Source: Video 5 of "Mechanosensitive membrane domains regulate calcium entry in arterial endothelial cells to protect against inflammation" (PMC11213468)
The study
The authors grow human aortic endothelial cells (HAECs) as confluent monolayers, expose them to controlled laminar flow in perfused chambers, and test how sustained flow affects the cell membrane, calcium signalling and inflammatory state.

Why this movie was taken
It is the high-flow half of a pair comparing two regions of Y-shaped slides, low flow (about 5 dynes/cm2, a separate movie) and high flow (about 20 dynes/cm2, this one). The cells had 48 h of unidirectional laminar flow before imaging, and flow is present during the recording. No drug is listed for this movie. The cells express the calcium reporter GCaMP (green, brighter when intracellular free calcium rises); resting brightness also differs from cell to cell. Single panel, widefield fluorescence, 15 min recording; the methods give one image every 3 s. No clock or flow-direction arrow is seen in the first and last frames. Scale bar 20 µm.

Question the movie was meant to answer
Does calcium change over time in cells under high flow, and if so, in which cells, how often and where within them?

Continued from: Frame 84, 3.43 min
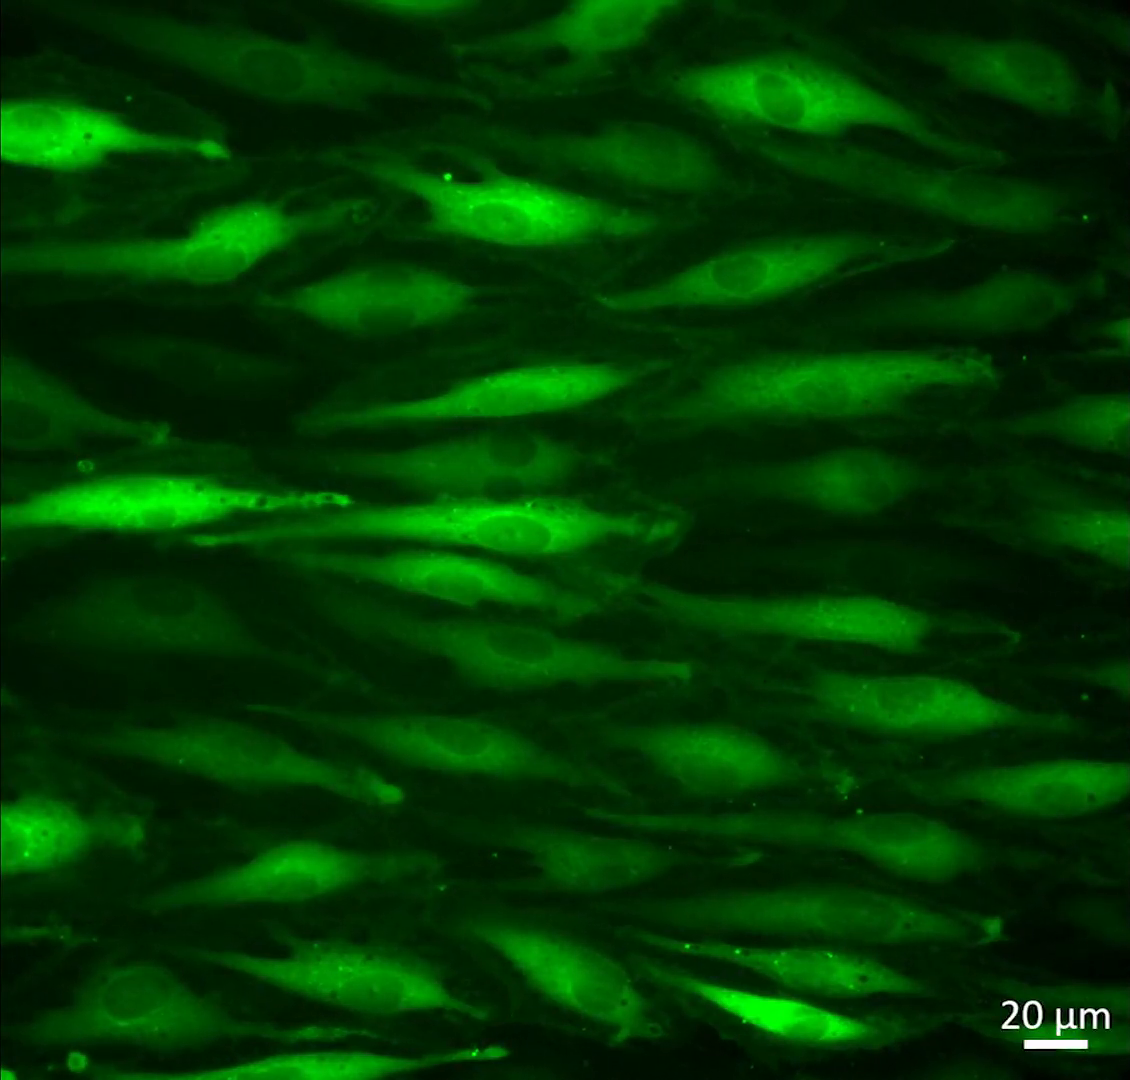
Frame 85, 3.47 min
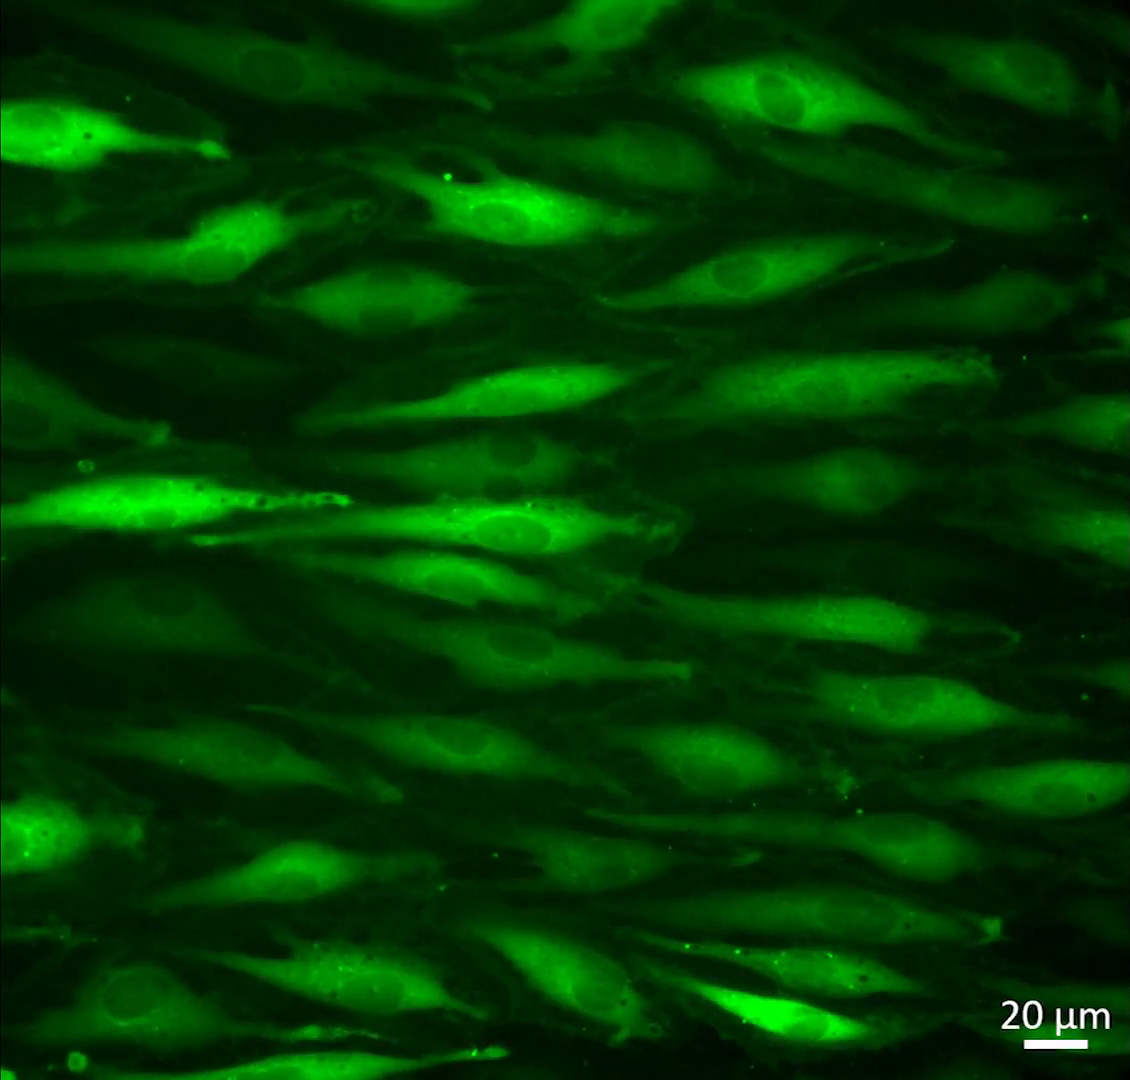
The calcium pulse at the lower-left spindle cell's right-facing tip is over within one 15 s refresh. Its tip drops almost to the level of the taper behind it, while the body and nuclear region stay at baseline and the tip keeps its shape and place. Calcium entry or release has probably stopped, leaving pumps, buffers and diffusion into the cell to clear a very small volume. The apparent speed should not be taken as the true clearance rate, because the picture changes only every 15 s.

Meanwhile the thin process extending from the large-nucleus cell at lower left brightens again modestly, at the site that flared near 0.99 and 1.98 min. This supports a reusable hotspot there, with entry or release machinery that recovers and fires again. The tapered end of a dim cell at upper left also rises, by roughly a quarter. The lower-right tip stays raised and is slightly brighter than before, so the pulses do not end together across the monolayer.

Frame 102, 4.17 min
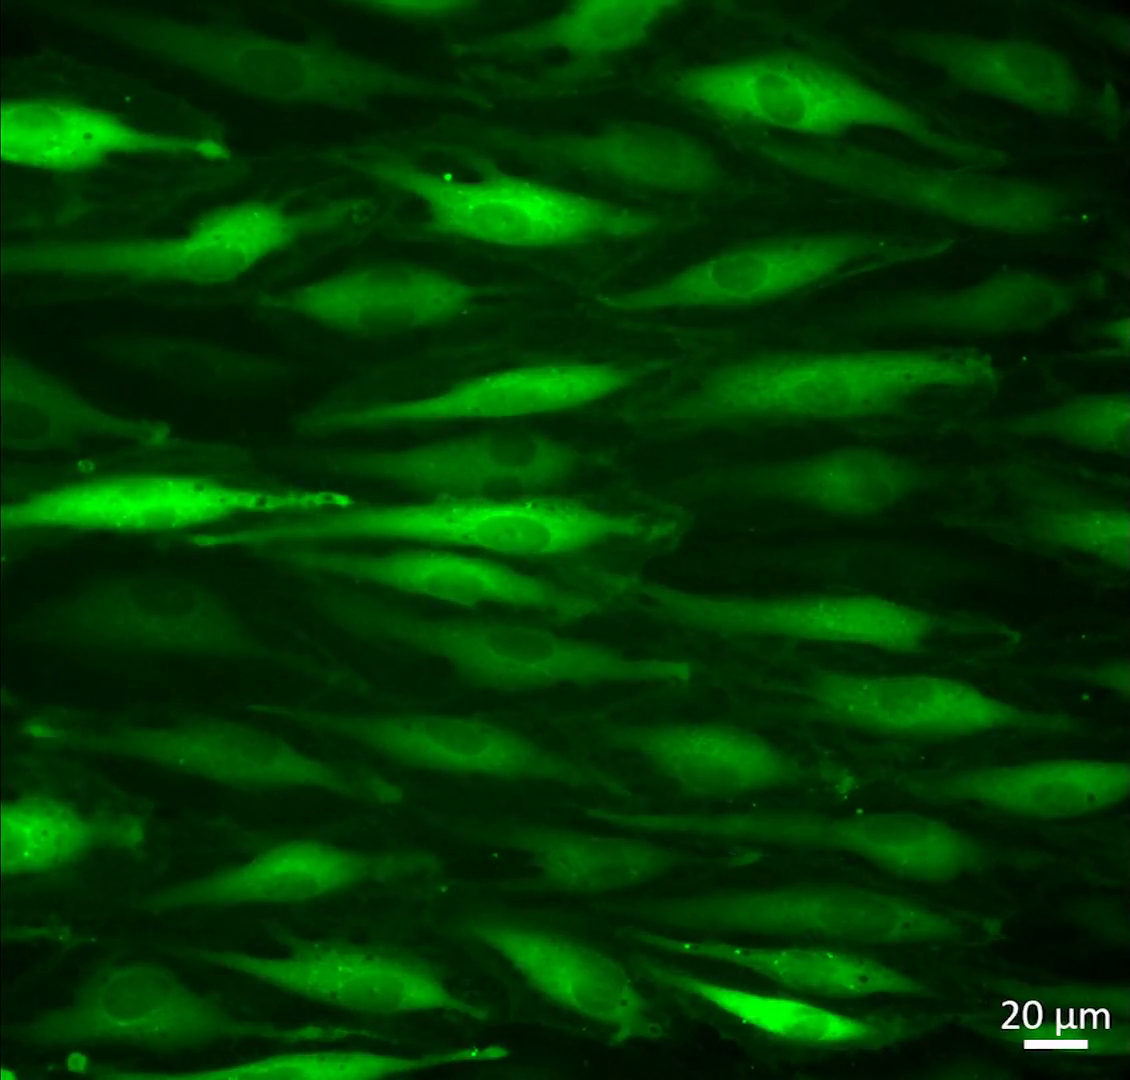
The lower-left spindle cell opens a calcium source at the end facing away from the favoured direction. Its thin process near the left edge is dark at 3.93 min and by 3.97 has about doubled in brightness over its last 15 to 25 µm. The cell's body and its other tip do not brighten, so the calcium probably enters or is released locally. This is the process that fired at 0.74 and 1.24, and its other tip fired at 1.49 and 3.22, so this one cell uses both ends. Polarity is therefore a bias in where the machinery sits or activates, not a restriction.

The lower-right tip is still raised at 3.72 but back at rest by 3.97. Having been raised in three successive refreshes, it held high calcium for at least 30 s, or reopened repeatedly, making it the longest pulse so far. The process beside the large-nucleus cell and the upper-left tip dimmed by 3.72, supporting brief pulses there. Other cell bodies hold baseline, with no sign of spread between neighbours.

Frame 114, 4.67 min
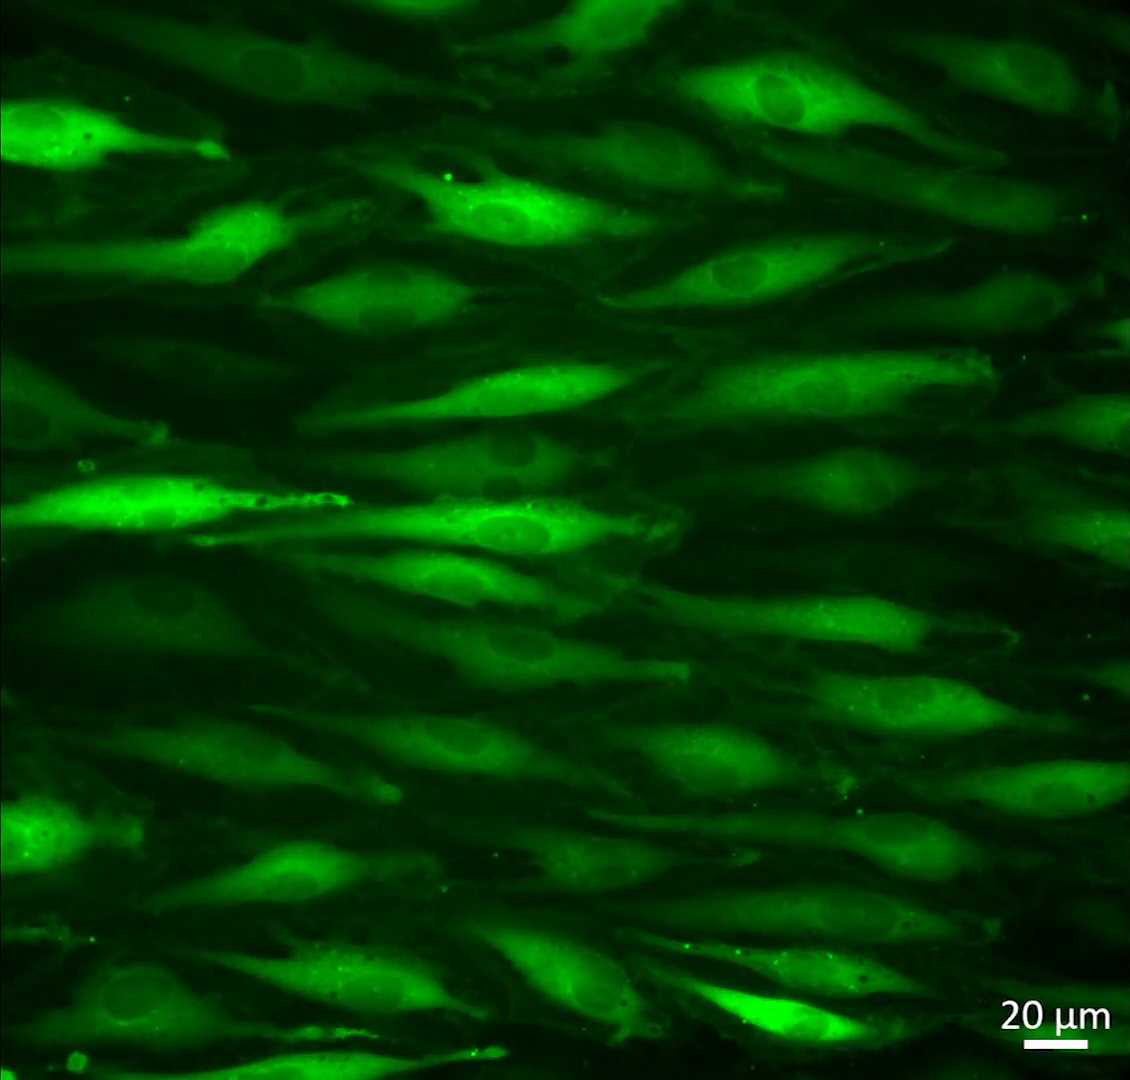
Calcium firing switches ends within the lower-left spindle cell. The flare in its left-edge process is gone by 4.21 min, so entry or release has probably stopped and pumps, buffers and diffusion have cleared the small volume. By 4.46 its opposite tip brightens by about a quarter, while the body between holds baseline. That silence argues against a wave crossing the cell and strengthens the view that each end has its own source, although a fast wave or a low signal along the body could go undetected.

By 4.21 the beaded process of the very bright cell at the left fires again, about 30% above rest, while its body stays flat. The bright mid-field cell's ragged end and the tapered end of a bright cell right of centre also rise modestly. By 4.46 the outer part of the process beside the large-nucleus cell brightens again, further supporting a reusable hotspot. The dim upper cell's tapered tip, which had begun to rise at 4.21, is then about 70% above rest, at the site that fired at 0.50. All these ends face the favoured direction, but quiet cells separate them, so nothing suggests cell-to-cell spread.

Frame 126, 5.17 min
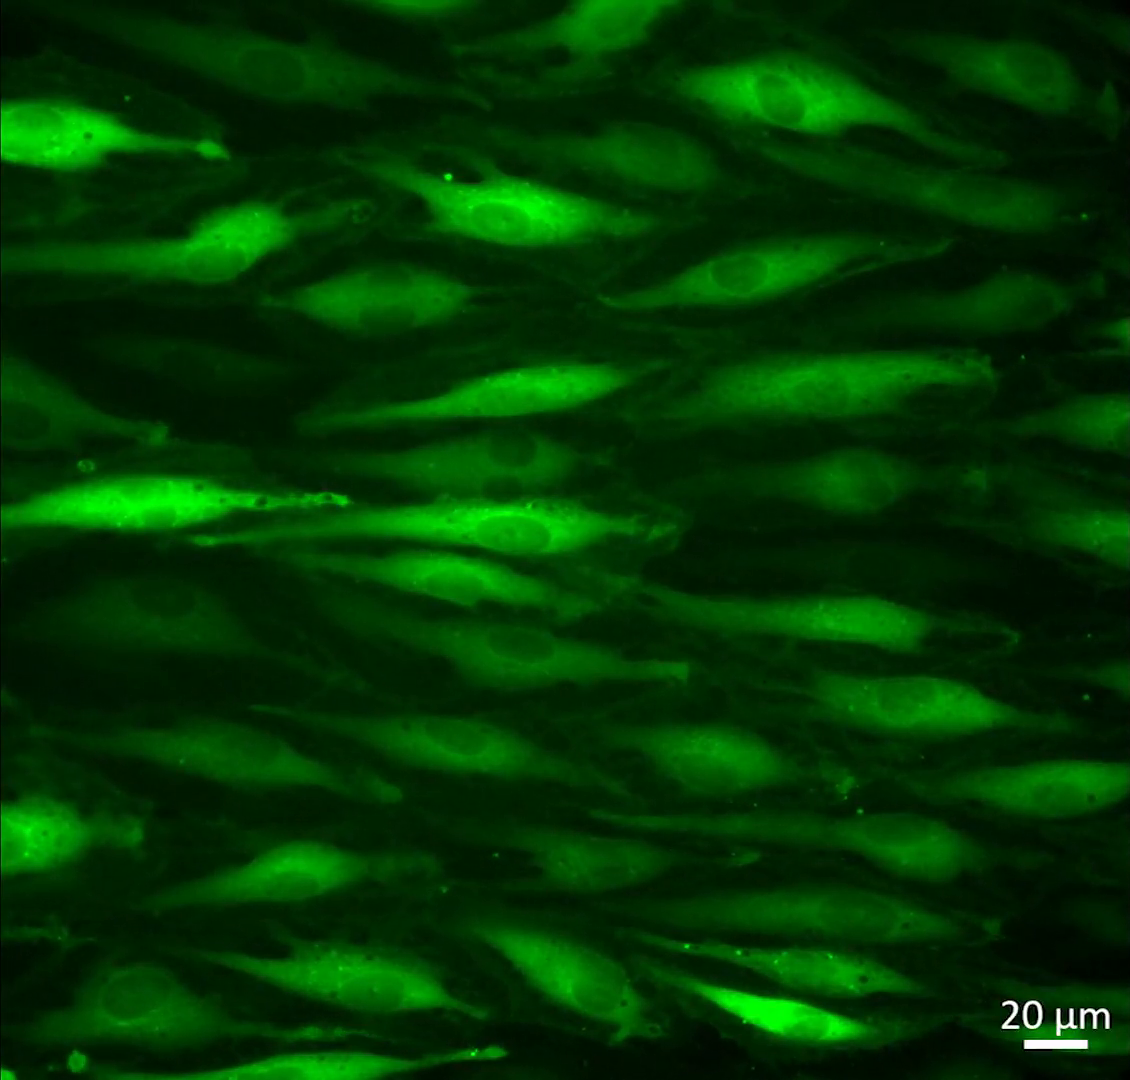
Calcium firing shifts again between cell ends, and no cell body visibly rises. By 4.71 min the lower-left spindle cell's right-facing tip is back near baseline and its left-edge process lights up again, about 30% above rest. The source has swapped ends for the third time, once more with nothing visible crossing the body. The dim upper cell's tapered tip is also at rest, while the process beside the large-nucleus cell fades over two refreshes and is dark by 4.96.

At 4.71 a narrow streak lights up at the right edge, more than doubling in brightness, then is gone by 4.96. It lies where the streak appeared at 0.74, so this is a reused hotspot, though its parent cell is unclear. At 4.96 a small patch appears just beyond a dim cell in the right half, probably at that cell's faint tapered end, about two thirds above rest. It faces the favoured direction, consistent with polarised machinery.

The streak's loss and the patch's onset coincide, but with one new picture every 15 s the timing does not show that one cell triggered the other.

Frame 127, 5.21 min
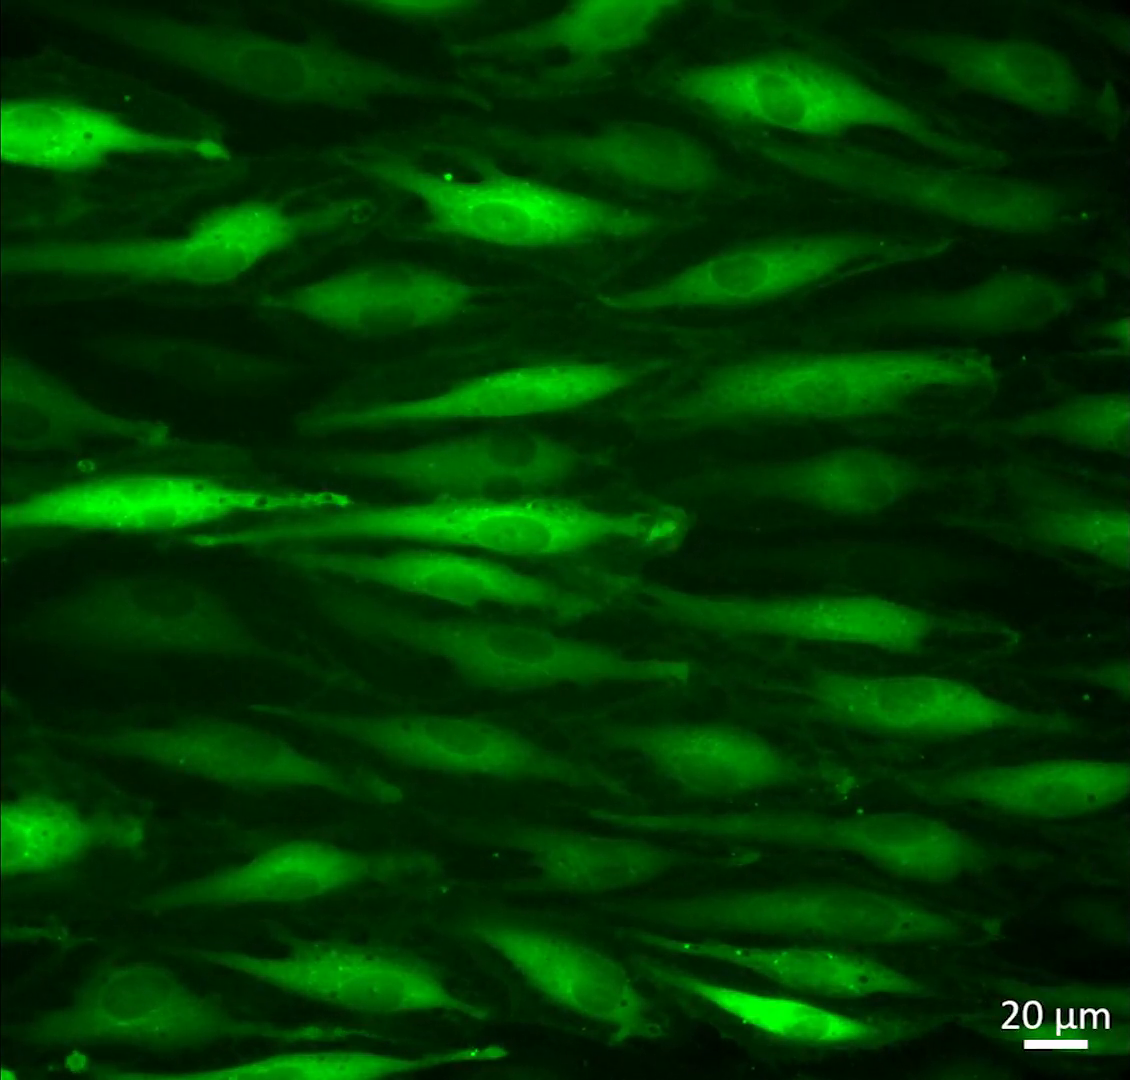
The bright mid-field cell reopens a calcium source at its ragged end, the site that flared around 1.49 to 1.74 min and then recovered. Within one 15 s refresh the last 15 µm or so brightens by nearly 70%, most strongly in a small core, and the faint fan-shaped margin around it becomes visible. The cytoplasm around the nucleus does not change. This is the strongest pulse so far at this end, which also rose at 0.50 and weakly at 3.22 and 4.21, so it is one of the clearer cases of a hotspot reused by an identifiable cell. It suggests that channels or release machinery stay anchored at this end and recover between pulses.

In the same step, the patch at the probable tapered end of the dim cell in the right half vanishes, so entry or release there has probably stopped and calcium has been cleared. That cell's body never rose. Both ends face the favoured direction, but the simultaneous switch reflects the 15 s refresh and is not evidence of communication.

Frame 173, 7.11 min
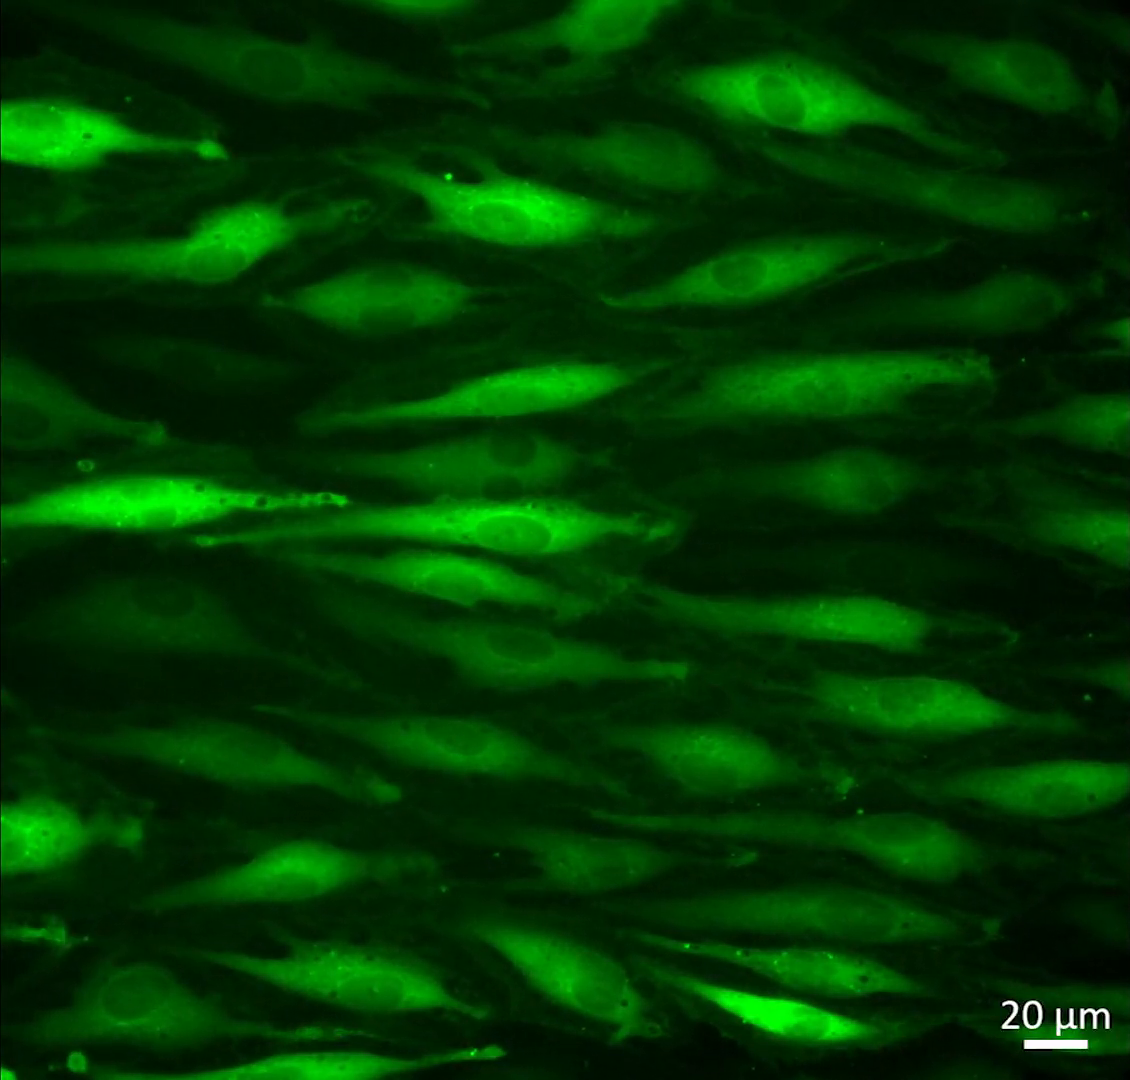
The bright mid-field cell shuts off its ragged-end calcium source within one refresh, by 5.45 min, and never raises calcium around the nucleus. Firing then moves through other ends. The bright left cell's beaded process rises near 5.70. The process beside the large-nucleus cell flares strongly at 6.20, more than 50% above rest, and is still raised at 6.45, so this pulse lasted at least 15 s. The left-edge cell's blunt tip fires again at 6.69. Each body stays flat, as if pumps and buffers clear the calcium close to its source.

At 6.45 a spindle cell above the broad upper-right cell brightens by about 40% along its left-facing taper. It is the second cell seen firing at the end opposite to the favoured one, so that exception is not unique to the lower-left spindle cell.

By 6.94 the thin, ragged process at the lower-left edge lights up about 70% above rest. It is the process that flared at 0.50, so it is a repeating hotspot, though its parent cell remains unclear. Past seven minutes the cells still signal in local pulses at reused sites, and nothing spreads between neighbours.

